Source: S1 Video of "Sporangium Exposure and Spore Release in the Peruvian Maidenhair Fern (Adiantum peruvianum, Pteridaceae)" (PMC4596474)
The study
The authors examine the false indusia of this fern, which are curved flaps a few millimetres long on the underside of the pinnule (leaflet) margins. Sporangia, the spore containers, develop on the abaxial surface of each flap. They use time-lapse filming, anatomy and high-speed filming of sporangia and spores.

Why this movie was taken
It compares flaps of different developmental stages as they lose water after the pinnule margins have been cut from plants grown in a greenhouse. Three detached pieces lie side by side, labelled in the first frame, from left to right: very young, young and mature false indusium. There is no stain or fluorescent marker; colours are natural, and flaps change from light green to dark brown as their sporangia develop. The recording speed is 1 frame per 5 min; no clock is printed, and some file frames are repeats, so total duration is unsure. A blue grid lies along the top; its spacing is not stated. Temperature and humidity for this recording are not given.

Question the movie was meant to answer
How do false indusia of different developmental stages behave during drying, and does their behaviour differ between stages?

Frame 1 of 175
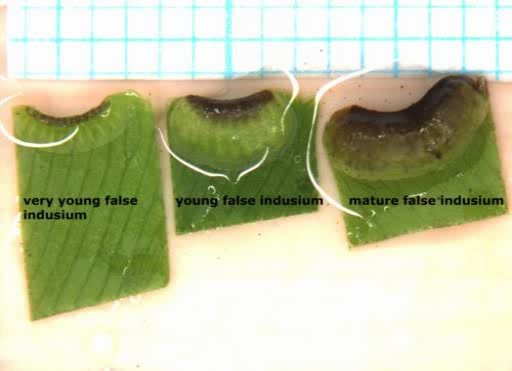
Each false indusium is a folded-over extension of the pinnule margin that works as a lid. Its spore-bearing abaxial surface faces the leaf blade, so developing sporangia sit sheltered in the narrow space beneath. In leptosporangiate ferns generally, a ripe sporangium must then dry: evaporation from its annulus cells bends it open under tension until cavitation snaps it back and throws the spores. A closed lid would obstruct that shot, so the flap should probably lift as it dries, and ideally only once the spores are ripe. Cutting the margins removes the vein supply, so this experiment asks whether stage alters the response to water loss. Young, thin-walled cells might simply lose turgor and shrivel, while stiffer mature walls could turn uneven shrinkage into directed bending.

All three flaps are now closed and apparently fully hydrated, lying smoothly over flat, green blades; the bright curved lines and small bubbles are probably edges of a water film. The two younger flaps are largely green, with darkening confined to the fold, and the very young one is narrowest. The mature flap is brown over most of its width, with a greener free edge, fitting advanced sporangia beneath. No sporangia are exposed, and drying has not visibly begun.

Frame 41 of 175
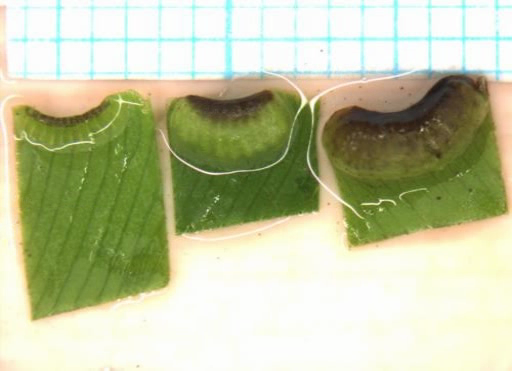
Surface water is evaporating before the tissue itself visibly dries. The film thins and draws back: its bright margins become narrower, the bubbles on the young blade disappear, and the film's edge now follows the free edges of the two younger flaps. Water probably lingers there because capillarity holds it in the narrow slit between flap and blade.

All three flaps keep their outline, width and position, with no curling, wrinkling or lifting, and the blades stay flat and green. Their cells are therefore probably still close to full turgor, since the external water evaporates first and keeps the air at the epidermis humid. Capillary adhesion could also help hold the lids down, so staying closed does not yet prove full hydration. The mature flap has no visible head start, which tells us little about stage differences until the film is gone. The first 40 frames are one held image, so all this film loss falls in a single recorded step, about 5 min.

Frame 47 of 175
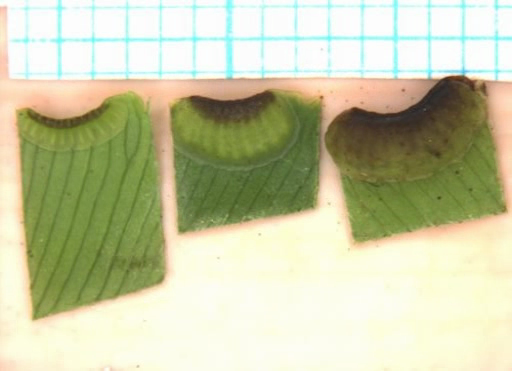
The free water is now gone and the pieces start to lose their own. The film retreats quickly, lasting longest along the mature flap's free edge, where the slit probably held it by capillarity, and then disappears there too. Only afterwards do the blades draw in slightly: the cut edges of the very young and mature pieces move inward, as expected when severed mesophyll cells lose turgor with no vein supply to replace the water. The blade veins stand out more, perhaps because softer tissue between them is thinning, although losing the glossy film would also sharpen them.

All three lids remain closed, so losing the visible film is not enough to release them; a hidden water layer could still hold them down. Radiating stripes in the younger flaps, probably veins that bear the sporangia in *Adiantum*, are clearer, and the young flap shows a thin, pale rim. The mature flap looks matte and its edge slightly uneven, but no stage is clearly opening first.

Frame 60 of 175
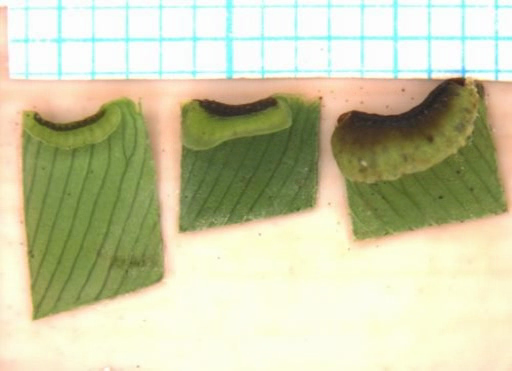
Drying now deforms the flaps themselves, and each stage responds differently. The young lid moves first and farthest: from about frame 52 its free edge withdraws quickly toward the fold and turns from a smooth arc into a nearly straight line, one end lagging. Its blade barely shrinks, so the change is local to the flap. Upward bending, seen foreshortened from above, probably contributes, but shrinkage or inward rolling could look similar. Uneven turgor loss between its two faces could drive bending without stiff mature walls.

The mature flap follows within minutes to tens of minutes, starting at one end. It pales over its outer half while its margin puckers into scallops, suggesting that soft tissue shrinks between stiffer veins. Air replacing water in or beneath the flap would make it more opaque, so some of the brown noted earlier was probably sporangia seen through wet tissue. The very young flap starts at about the same time as the mature one and has lost roughly a quarter of its visible width as its stripes fade. No stage visibly exposes sporangia, so movement is not restricted to ripe flaps, but true opening is still unproven.

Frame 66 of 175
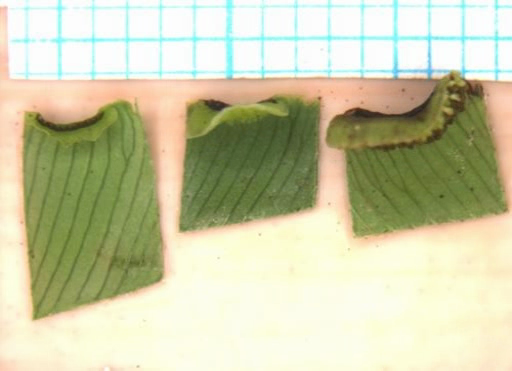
The mature flap now truly opens: as its edge retreats, dark clumps, almost certainly brown sporangia, emerge first at the end with the deepest scallops, then along the middle. The far end still hides them. A pale spot on the flap moves much closer to the fold but keeps its distance from the free edge, which fits hinge-like lifting near the fold better than uniform shrinkage. Greater contraction on the outer (adaxial) face could pull the lid up, since its blade stays flat.

The young flap's centre leads: its pale rim arches up to the fold while one end lags well behind, until a striped green surface, probably the abaxial face with immature sporangia, shows beneath. This supports upward bending over the inward rolling considered earlier. The very young flap puckers and its visible width falls to about half. Collapse of thin-walled cells could pucker it, but its blade hardly shrinks, so foreshortening of a lifting margin probably contributes; its underside is not yet clearly visible. Opening thus doesn't require ripeness, though only the mature flap presents obvious brown sporangia; no spore discharge is visible.

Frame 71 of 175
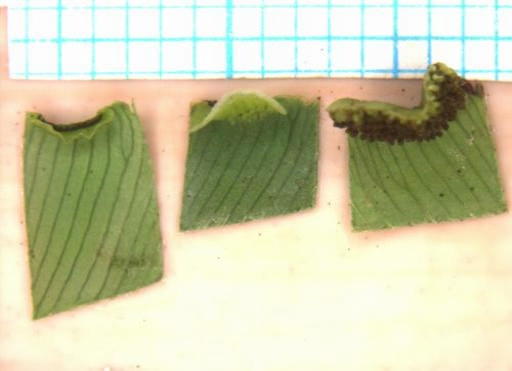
The mature false indusium now exposes sporangia along its whole length: the flap tips back toward and over the fold, bringing dense brown sporangia into view. The end that still hid them opens last, and there a smooth strip of outer face still shows, so reflexion is not complete. The outer face looks narrower while the sporangial band broadens, and the flap's back covers the dark strip at the fold. This strengthens the case for rotation near the fold, probably driven by greater contraction of the outer (adaxial) side, since the blade shifts only slightly; in a companion recording, outer epidermal cells of a drying lid crumple and crowd together. The sporangia look crowded and intact, with no discharge visible; open air should now speed their own drying.

The young flap also keeps bending, its centre arching past the fold to show pale green, dotted tissue, probably immature sporangia, while one end lags. The very young flap's middle narrows into sharper scallops, but at one end its pale rim rises to the fold and a narrow green strip, probably its underside, appears beneath. Some upward bending is thus present even at this stage.

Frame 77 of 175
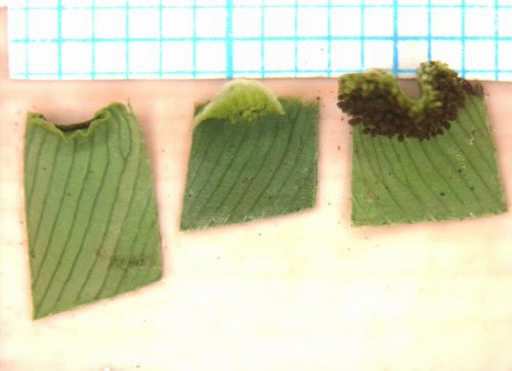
The mature false indusium keeps bending back, and its lagging half now catches up. The smooth green strip there rolls out of sight, replaced by a knobbly, pale green rim above a widening sporangial band. This rim may be the abaxial margin, puckered as soft tissue dries between veins, which fits the greener free edge seen at the start, or may carry young green sporangia. The flap also curves lengthwise, its two arms drawing closer around a U-shaped gap, so stiff hinge rotation alone can't explain the motion; shrinkage along the margin probably contributes. Its sporangia now stand out as separate grains, perhaps because bending spreads their bases apart, but none clearly opens or discharges.

The young flap continues more slowly, its centre lifting to present granular, pale green, probably immature sporangia while its ends stay low. The very young flap finishes most of its change: both ends turn up until their pale rim reaches or passes the fold, with a thin strip of probable underside below, while the pleated middle still shows its outer face. The stage difference is therefore one of degree: a narrow, crumpled flap bends back only at its ends and presents no recognizable sporangia.

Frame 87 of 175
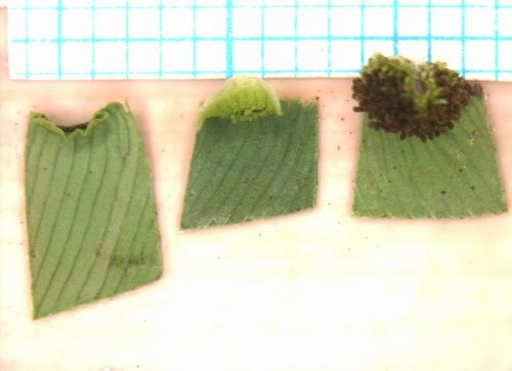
The mature false indusium now curls along its length as well as back over the fold. The arm nearer the young piece swings inward and the U-shaped gap closes to a small hole, quickly at first and then more slowly, so most of the bending may be nearing its end. Shrinkage of the free margin, puckered around the hole, probably draws the arms together while contraction of the outer face keeps the lid reflexed. The sporangial face becomes strongly convex, and the brown sporangia fan outward, which should improve airflow and clear paths for their shots. None is visibly bent open or discharging. Some green grains on the rim match sporangia in size, so the rim may well carry young ones.

The young flap narrows slightly and lifts its lagging end, exposing a ridged, pale green underside. The very young flap barely changes. Below the swinging arm, the mature blade continues a drift toward the fold that began by about frame 60, while its other side hardly moves. Points on the drifting side move together, so contraction or lifting near the fold, or a pull from the curling lid, fits better than even shrinkage. The blade's veins also fade, so it too is probably losing water.

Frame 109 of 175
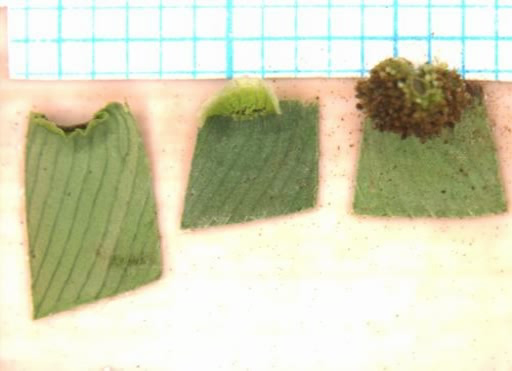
The mature sporangia have started to release spores, after their lid has almost stopped moving. The brown sporangia first lighten, most clearly on the outer arm, and the dense mass becomes looser and more mottled, probably as annulus cells lose water and pull the sporangia open. The first new specks appear at about frame 100 on the blade beside that arm. Brown specks then multiply quickly on the mature blade, thickest there, and on the surface around it. They are probably spores, perhaps mixed with sporangium fragments. Their spread in several directions, some well beyond the piece, fits catapult ejection better than simple falling, although no individual snap is resolved. In this lid, opening precedes discharge by well over an hour. That order is not fixed: in a companion recording, one mature lid is already shedding spores while it has barely lifted, so sporangial ripeness or dryness probably sets the delay.

The young flap shrinks only slightly, its sporangia still green and intact-looking, and the very young flap holds its puckered shape. Specks near them probably come from the mature sporangia. Bending begins before ripeness, but visible discharge appears confined to the mature stage.

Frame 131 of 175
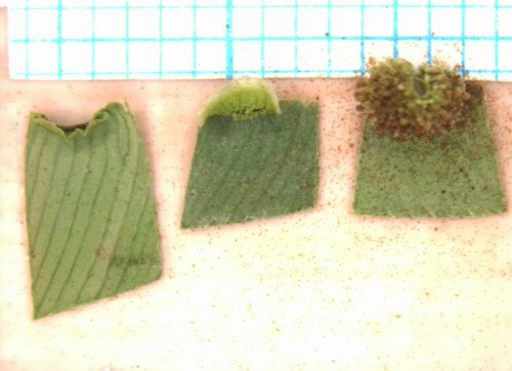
The mature false indusium is now in its main phase of spore release, with the lid itself essentially at rest. Deposits first build up beside the outer arm, where discharge began, then increase beside the arm nearer the young piece and in front of the sporangial face, and keep thickening through the interval. Such gradual build-up suggests that sporangia dry and fire one after another, perhaps because exposure and ripeness vary. The specks are densest near the flap, but some land more than a blade length away in several directions, which supports ejection, although air currents could also carry them.

The sporangia turn from dark brown to patchy tan and stand out more separately. Much of the dark tone probably came from the spores, so the paling likely reflects emptying as well as the wall drying I proposed earlier. Many remain dark, so release is probably incomplete.

The young flap holds its position with its sporangia still green, and the very young flap stays puckered, only its ends turned up. Drying alone therefore hasn't triggered visible discharge from immature sporangia.

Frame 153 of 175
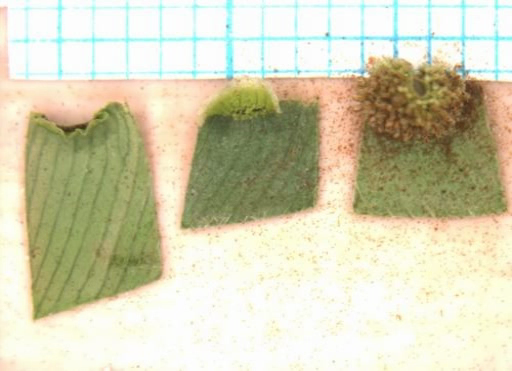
The mature sporangia keep emptying while their lid stays reflexed and almost still, so discharge no longer depends on visible lid movement. The sporangia along the edge facing the blade, among the darkest before, now fade to tan as well, suggesting that release has spread across the mass. The sporangial cluster keeps nearly its full size while the deposit thickens, so most sporangia probably stay attached as empty cases and the specks are mainly spores. Some larger specks may be spore clumps, wall fragments or whole shed sporangia; in another mature lid of this study, many sporangia detached during discharge.

Spores gather most densely beside the arm nearer the young piece and just in front of the sporangial face, while the scatter beyond the blades also grows. Weak shots or spores caught on neighbouring sporangia could explain the near deposit. Most of this build-up comes in the first half of the interval; after about frame 143 only a few new specks settle, so the supply of sporangia ready to fire is probably running out, although some still look dark.

The young flap contracts slightly, its sporangia still green, and the very young flap stays shrivelled, only its ends turned up. Longer drying still produces no visible discharge from either.

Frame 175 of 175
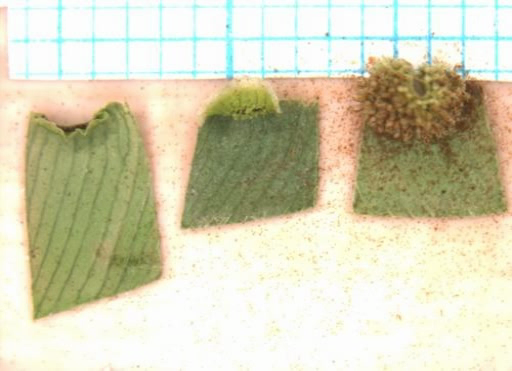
The system has come close to rest: the mature lid holds its reflexed curl, and spore release has slowed to little or nothing that can be resolved. The sporangial mass keeps its size and patchy tan tone, and the deposit in front of it and on the blade shows no clear thickening. Most sporangia ready to fire have probably done so and remain attached as empty cases. The brown patches beside the outer arm could be trapped spores or unspent sporangia. This quiet is not a run of repeated frames, but sparse late shots could still be missed, so a complete end to discharge isn't proven.

The young flap stays bent back with green sporangia, and the very young flap stays puckered, its ends turned up and its middle still covering its underside. Across the movie, drying crumples the very young flap and lifts only its ends, partly opens the young one, and fully reflexes the mature one before its spores fly. Bending ability therefore seems to develop before sporangia ripen, while discharge appears to need ripe sporangia. With one piece per stage and no rewetting, neither variability nor reversibility can be judged.

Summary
The false indusium is a drying-driven lid over the sporangia. Water loss probably contracts its outer (adaxial) face more than its spore-bearing face, bending it back. Companion recordings fit this: the outer epidermal cells of a drying lid crumple and crowd together, and a lid detached from its blade still curls. Frames 1–40 are one held image; after that every frame is new, so at 5 min per frame the drying lasts about 11 h. All three flaps stayed closed until the surface water had gone, by frame 45 (about 25 min). The young edge began to withdraw at about frame 52, the mature and very young ones between about 54 and 61. The mature flap exposed brown sporangia at about frame 66, bent back through frame 77, and curled lengthwise by frame 87; its main movement (60–87) took about 2.25 h. Spores appeared from about frame 100, accumulated mostly until about 142 (roughly 3.5 h), and showed little further build-up by frame 175. Scatter in several directions fits catapult ejection, though no single shot is resolved.

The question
Behaviour differs between stages. The very young flap puckers and loses about three quarters of its visible width (56–77); its two ends turn up to the fold, showing a thin strip of probable underside, but its pleated middle stays down and no sporangia are recognizable. The young flap bends back, exposing pale green, probably immature sporangia (60–77), but stops partway and shows no discharge by frame 175. The mature flap reflexes fully, curls lengthwise and presents brown sporangia (66–87), then releases spores (100–142). The movie answers clearly for these three pieces, but only partly for the stages in general: there is one flap per stage, hydration was not measured, and pieces differ in size and initial water film. It cannot show the mechanism, reversibility, or behaviour on an intact plant.

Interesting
1. The young lid starts slightly before the mature one and travels farther by frame 60, and even the very young flap lifts its ends, so bending ability precedes ripeness. Water supply, rather than mechanical immaturity, may keep young lids closed on the plant. The early movement is clear, but this explanation is a guess. Compare intact and cut flaps of several stages in controlled humidity, measuring water content.

2. The mature flap also curls lengthwise, closing its U-shaped gap (77–87), while the blade below one arm is drawn toward the fold (60–87). Marginal shrinkage between stiffer veins could add to bending across the flap and fan the sporangia apart. I am confident of the curl, but unsure of its cause. Track surface markers in three dimensions, and repeat with strips cut along and across the veins.

3. Discharge lags more than an hour behind exposure here and builds up first beside one arm, then the other (100–131). In a companion recording, one mature lid sheds spores while barely lifted, so the lag is not a fixed rule. Sporangia probably dry and fire individually, according to exposure or ripeness. I am fairly sure of the order, though air currents may bias the deposits. Film single sporangia at high speed in still air, after opening lids by hand at different humidities.

